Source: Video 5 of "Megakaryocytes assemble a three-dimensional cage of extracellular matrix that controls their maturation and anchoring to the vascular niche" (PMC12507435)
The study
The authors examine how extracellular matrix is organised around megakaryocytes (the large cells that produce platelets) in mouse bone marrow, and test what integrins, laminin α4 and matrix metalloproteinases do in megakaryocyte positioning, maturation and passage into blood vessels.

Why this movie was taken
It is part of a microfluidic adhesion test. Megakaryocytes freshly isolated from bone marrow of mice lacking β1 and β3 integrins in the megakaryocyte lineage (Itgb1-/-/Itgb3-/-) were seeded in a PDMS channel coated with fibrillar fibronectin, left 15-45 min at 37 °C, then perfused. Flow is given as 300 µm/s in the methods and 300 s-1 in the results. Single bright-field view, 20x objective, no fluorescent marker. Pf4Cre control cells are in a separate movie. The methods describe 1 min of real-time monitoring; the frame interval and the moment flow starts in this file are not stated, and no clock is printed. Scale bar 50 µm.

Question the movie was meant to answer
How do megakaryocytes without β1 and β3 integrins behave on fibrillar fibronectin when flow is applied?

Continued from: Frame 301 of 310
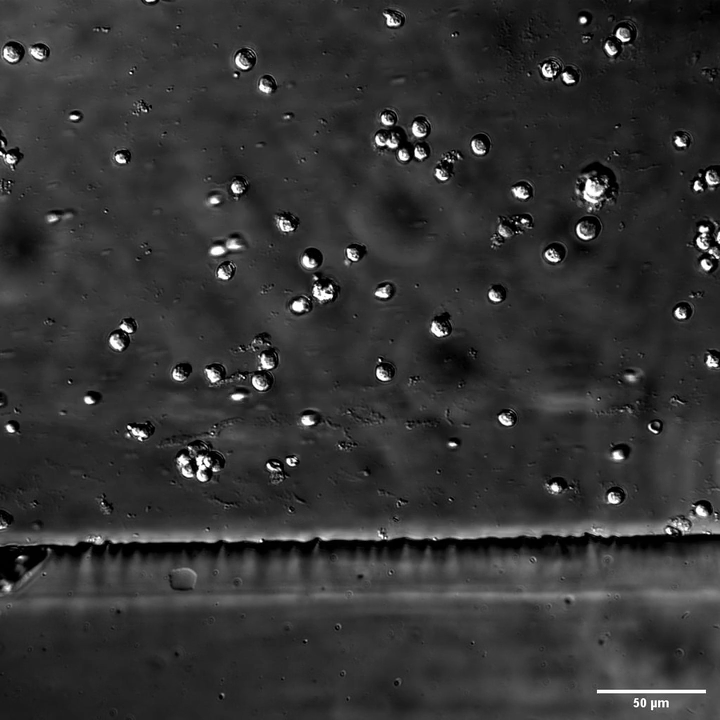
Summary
Integrins containing β1 or β3 normally bind fibronectin and couple it to actin, so a megakaryocyte can reinforce its grip against drag. This assay asks what hold remains without them. No clock is printed, so times are frame numbers; each distinct image fills ten frames.

Flow was already running at frame 1 and rose by frame 11, when the large oval megakaryocyte candidate and a whole clump of small cells were gone. Most loss was over by frame 31. From frames 51 to 131, survivors crept downstream, swung around neighbours, or slipped before release. From about frame 141 flow fell, and attached cells recoiled upstream, so part of the earlier movement was stretch rather than permanent slip. One passing cell of about 11 µm lodged by frame 251. By frame 301 residents held while others drifted past under slow flow. The rough-surfaced large cell stayed throughout, and no candidate visibly spread.

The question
The movie answers partly. Large cells, the likeliest megakaryocytes, mostly failed to withstand flow on fibrillar fibronectin. Of three cells about 15 µm or larger in frame 1, the oval one was gone by frame 11 and another by frame 21; only the rough-surfaced one remained. In the Pf4Cre control movie, a cell of nearly 30 µm and two attached partners stayed to the end, although the large cell was drawn out by several µm and long streaks still passed. Platelets of this double-knockout design also barely adhere to fibrillar fibronectin under flow [PMC12396298]. Together these fit weak adhesion without β1 and β3 integrins. They do not prove it: each movie offers only a few large cells, identities are unlabelled, larger cells meet more drag, and flow is not shown to be matched. Many small cells left here, while most scattered small cells held in the control, so settling, coating or load may differ. Pf4-Cre can also recombine in other blood lineages [PMC3531453], so small cells are an imperfect internal control. Persistence after about frame 171 is a weak test.

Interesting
1. Reversible displacement. All 17 singly attached cells followed had been pushed about 0.6-3.7 µm downstream by frame 131, and all moved back as flow fell, by amounts from slight to nearly complete; looser bodies returned up to 11 µm. The channel wall did not shift, and from frame 211 drifting cells still went downstream, so recoil is likely. Granular patches recoiled too, so the spring could lie in fibronectin fibres as well as in membrane tethers or cortex. Labelled fibronectin, membrane dye, tracer beads and stepped flow would separate these.

2. A large cell that never left. The rough-surfaced cell, nearly 20 µm, yielded only about 0.6 µm and returned to within about 0.1 µm along the flow. It might use other receptors, stick nonspecifically because it is damaged, have escaped deletion, or not be a megakaryocyte. Its retention is certain, the cause unknown. CD41 would not mark it if deletion worked, since CD41 needs β3; GPIb (CD42), normal on platelets of this genotype [PMC12396298], with β1/β3 staining, a viability dye and a blocked uncoated channel would help.

3. Neighbours as anchors. Some cells pivoted around partners without separating (frame 51). Two that came away from their neighbours at frame 91 were gone by frames 101 and 111. Cell-cell contact may retain some cells, with moderate confidence, though whole clumps also left early. Comparing detachment of single and clustered cells of equal size, at different seeding densities, would test it.

